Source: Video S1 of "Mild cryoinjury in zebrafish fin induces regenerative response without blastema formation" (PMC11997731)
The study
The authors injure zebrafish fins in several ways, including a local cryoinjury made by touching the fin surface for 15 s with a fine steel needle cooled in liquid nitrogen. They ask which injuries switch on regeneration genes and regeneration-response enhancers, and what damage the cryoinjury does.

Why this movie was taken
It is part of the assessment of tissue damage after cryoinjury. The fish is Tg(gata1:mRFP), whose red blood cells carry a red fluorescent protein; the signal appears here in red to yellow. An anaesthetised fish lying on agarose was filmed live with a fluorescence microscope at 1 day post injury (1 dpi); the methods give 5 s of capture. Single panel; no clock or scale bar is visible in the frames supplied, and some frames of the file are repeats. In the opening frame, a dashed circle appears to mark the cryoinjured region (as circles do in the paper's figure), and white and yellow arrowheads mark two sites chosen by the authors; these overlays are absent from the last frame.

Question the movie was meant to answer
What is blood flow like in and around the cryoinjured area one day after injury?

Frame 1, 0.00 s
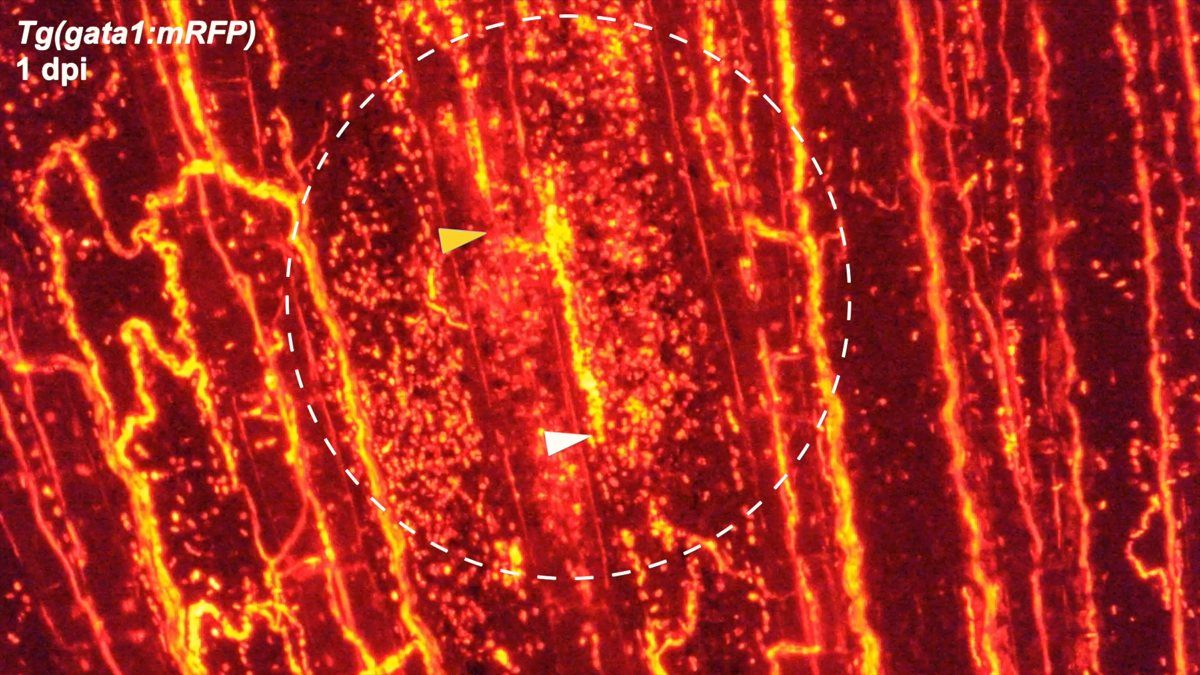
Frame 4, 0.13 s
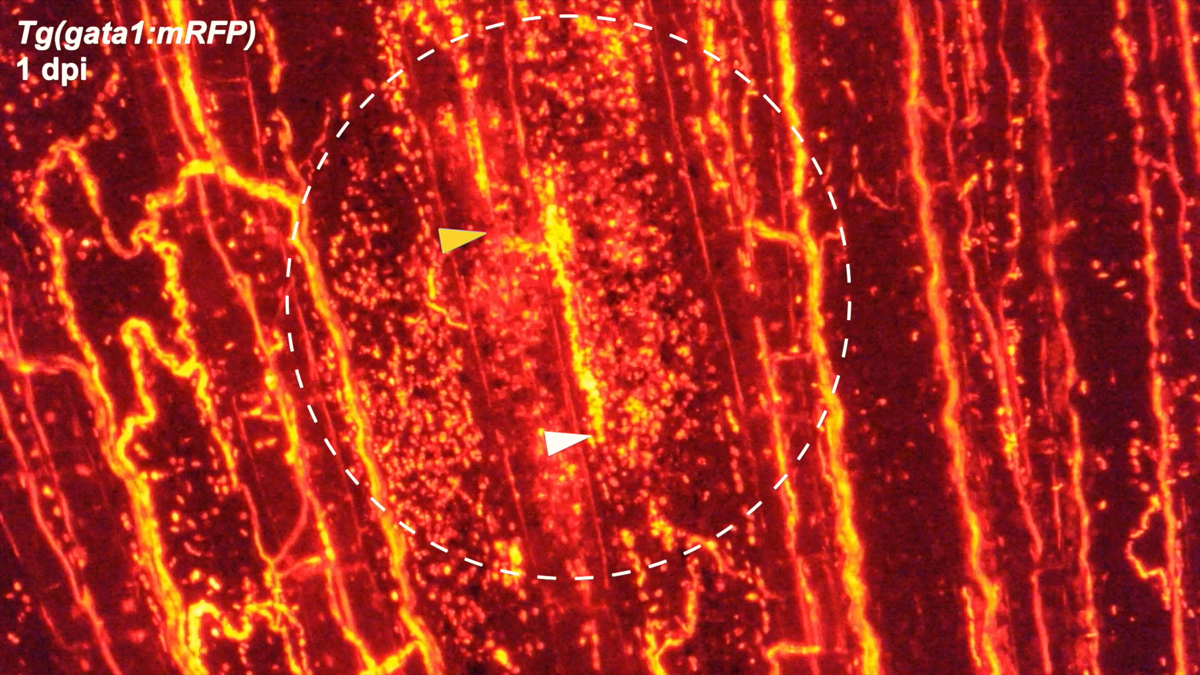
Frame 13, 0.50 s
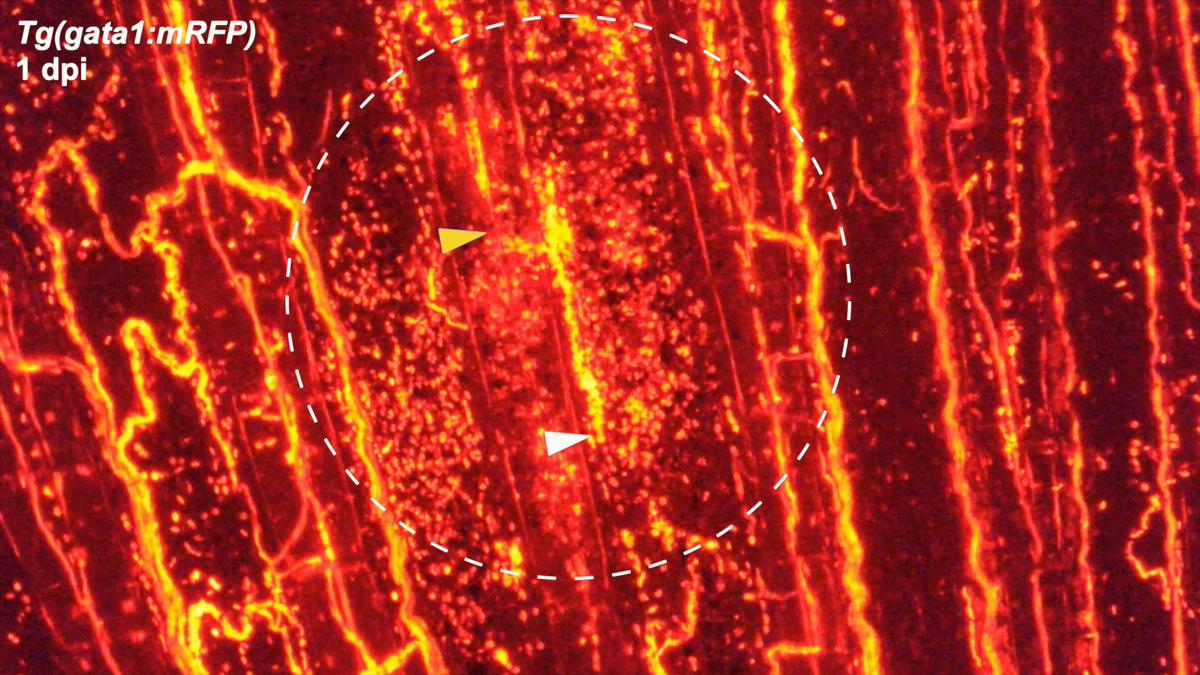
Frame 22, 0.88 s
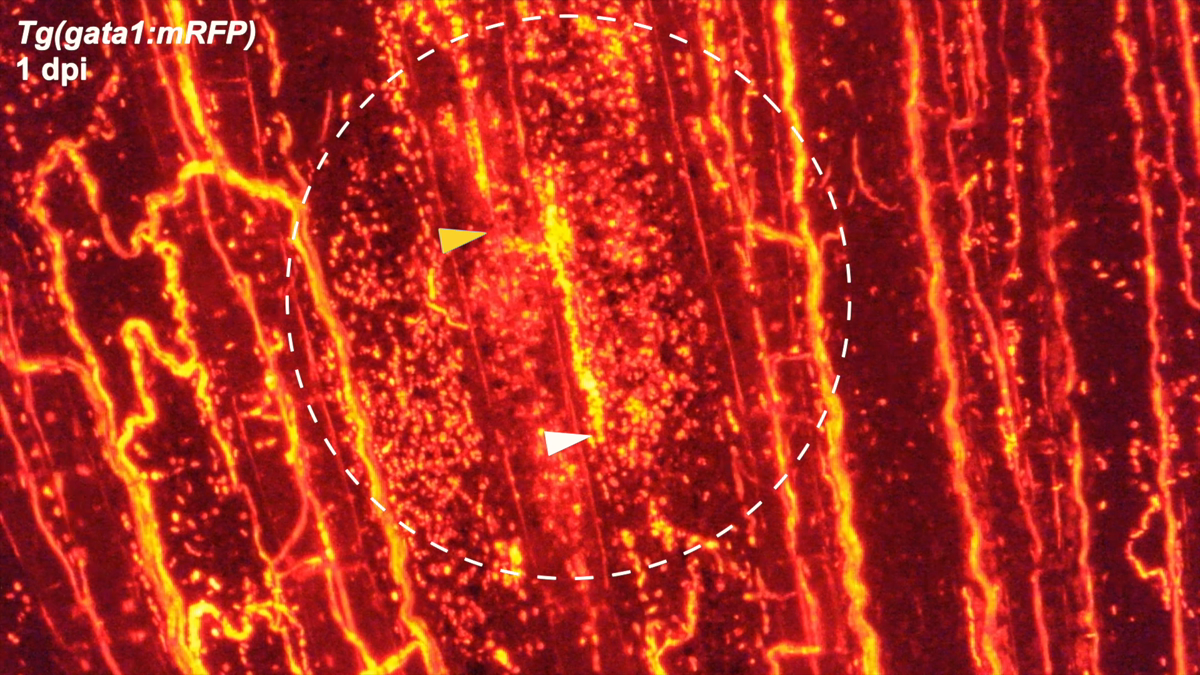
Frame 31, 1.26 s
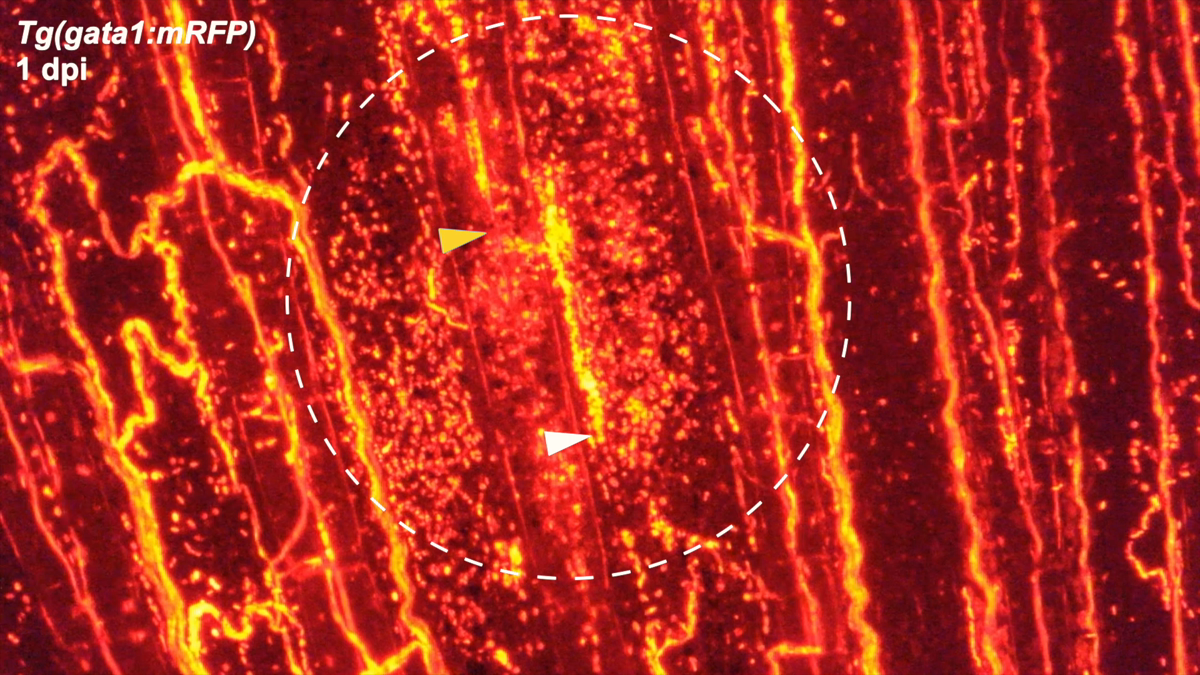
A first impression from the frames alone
A thin vessel keeps moving red cells outward beside a packed, motionless column in the same injured ray. Frames: the dense column ending at the white arrowhead keeps its grain through about 13 image changes, while the sparse cells in a thin line along the same ray shift outward each time. Inference: the thin line is probably the ray artery and the column a vein. Freezing would then have stopped the outflow vessel but spared an inflow vessel. If the artery still delivers cells to a ray whose main vein is blocked, that blood needs another exit, such as side links to the flank veins, or it would add to the packing. Identity and cause are unproven, and one fish is shown.

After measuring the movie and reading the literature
Frozen fin ray: artery creeps, veins stand still
In one zebrafish, a day after a spot on the fin was frozen, red blood cells still crept outward through a thin artery-like vessel in the injured ray, while the two packed, vein-like vessel segments beside it did not move.

A fin ray holds a central artery and two flanking veins. Has a ray frozen one day earlier lost flow in both directions, or only the return?

This is one ray in one fish, without vessel labels and without earlier time points, so cause cannot be tested. What is seen is clear. The dense column at the white arrowhead does not move: its grain correlates at 0.99-1.00 between distinct images and varies no more than loose spilled cells. A second packed segment, near the yellow arrowhead, is equally still. Between them a thin line carries cells up the image, through the frozen zone and out at the top. Motion was upward in 6 of 6 windows and absent on sideways-displaced paths. A stricter constant-speed test failed in the two windows under the haemorrhage, so speed and continuity are weakest there. Drift is negligible and repeated frames were removed.

Identity is inferred. Six of six large flank vessels flow down; several long thin vessels in other rays flow up like this line, though some thin vessels gave no clear direction. Rays converge downward, so up is outward. At 3 dpi the vessels at the column's place flow down and those at the line's place flow up, although matching between movies was by eye and the artery's sideways control was not zero. This fits one perfused artery and stalled veins. The packing is partial: above y 150 and just below the white arrowhead the right vein's expected course is dim and still rather than packed.

The first reader was therefore right about the motion and probably about the vessels. That freezing spared the artery is not shown; it may have stopped and reopened first. It seems faster at 3 dpi, but flank veins do too, and playback rate is unverified. Drainage is also open: the line leaves the field still moving, no moving side branch was seen, and an inter-ray capillary that enters the flank vein has its source out of view.

The paper reports congestion, reduced flow and recovery (Fig. 3b). Its other figures show no blood vessels after cryoinjury. In the passages read it does not separate arteries from veins. The nearest opened study froze the fin more severely, saw no circulation in the injured tissue, and the distal fin was shed. What is left as new is modest: outward flow persisting beside stalled veins after a mild freeze, in one ray. Repeated imaging of labelled vessels from minutes onward would decide the cause.

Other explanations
(a) Drift, repeated-frame or compression artefact: low drift, shuffles, sideways paths and still column in the same images speak against it. Likelihood 0.02.
(b) Temporal aliasing reversing direction: features advance 3-13 px per image as continuous streaks, same direction at 3 dpi and in other thin vessels. 0.04.
(c) Line is a bypass capillary or opposite-hemiray vessel, or a left-vein segment running backwards: long, straight, matches an upward vessel at 3 dpi, and a still packed segment lies separately beside it above the cross-link. Not excluded without a label. 0.10.
(d) Column is blood outside a vessel: it follows a cross-link pattern that flows again at 3 dpi. 0.07. Clot versus loose stasis inside the lumen cannot be told apart.
(e) Artery was also hit and is recovering, or reopened before the veins: at least as likely as selective sparing. The artery-like vessel moves about 7-11 px/frame at 3 dpi against about 3-9 px per 0.4 s image at 1 dpi, if both files play in real time (unverified). Flank veins are faster at 3 dpi too, so part may be whole-fish circulation.

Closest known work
Nearest: PMC4920184 (opened, passages): zebrafish fin cryoinjury; tie2:EGFP lost at the freezing plane within 10 min, no circulation in the injured tissue, clots, distal ischaemia, distal fin shed. Same injury kind; left as new here is that, after a milder local freeze, one artery-like vessel carries cells through the lesion at 1 dpi beside still vein segments.
PMC11997731 (opened): source; reports congestion and reduced flow, not the split by vessel and direction.
PMC12924073 (opened, passages): ray artery flanked by two veins; no injury.
PMC4275597 (opened, passages): arteries in regenerating fins; no cryoinjury flow.
PMC9358912 (abstract only): vascular stasis as a frostbite phase; no artery/vein comparison in what I read.
Searches on freezing, burns and fin vein occlusion found no direct intravital match. That veins stall before arteries after injury is recalled general knowledge, not verified here.

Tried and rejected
Raw whole-line cross-correlation peaked at zero because static spilled cells overlie the line. Linear shear failed in two dim windows; pairwise asymmetry with sideways controls was added. I first read both veins as packed up to the top of the field; the right vein above y 150 is neither packed nor moving, so this was withdrawn. One shear result for the column at -6 px offset gave p 0.01, but at -0.5 px/image with mirror score 0.183 against 0.191, so not directed motion. Automated lag fits for S2 at first missed the artery; wider lags found it, with the 6-frame lag at the edge of the search range. No absolute speed: no scale bar, playback unverified.

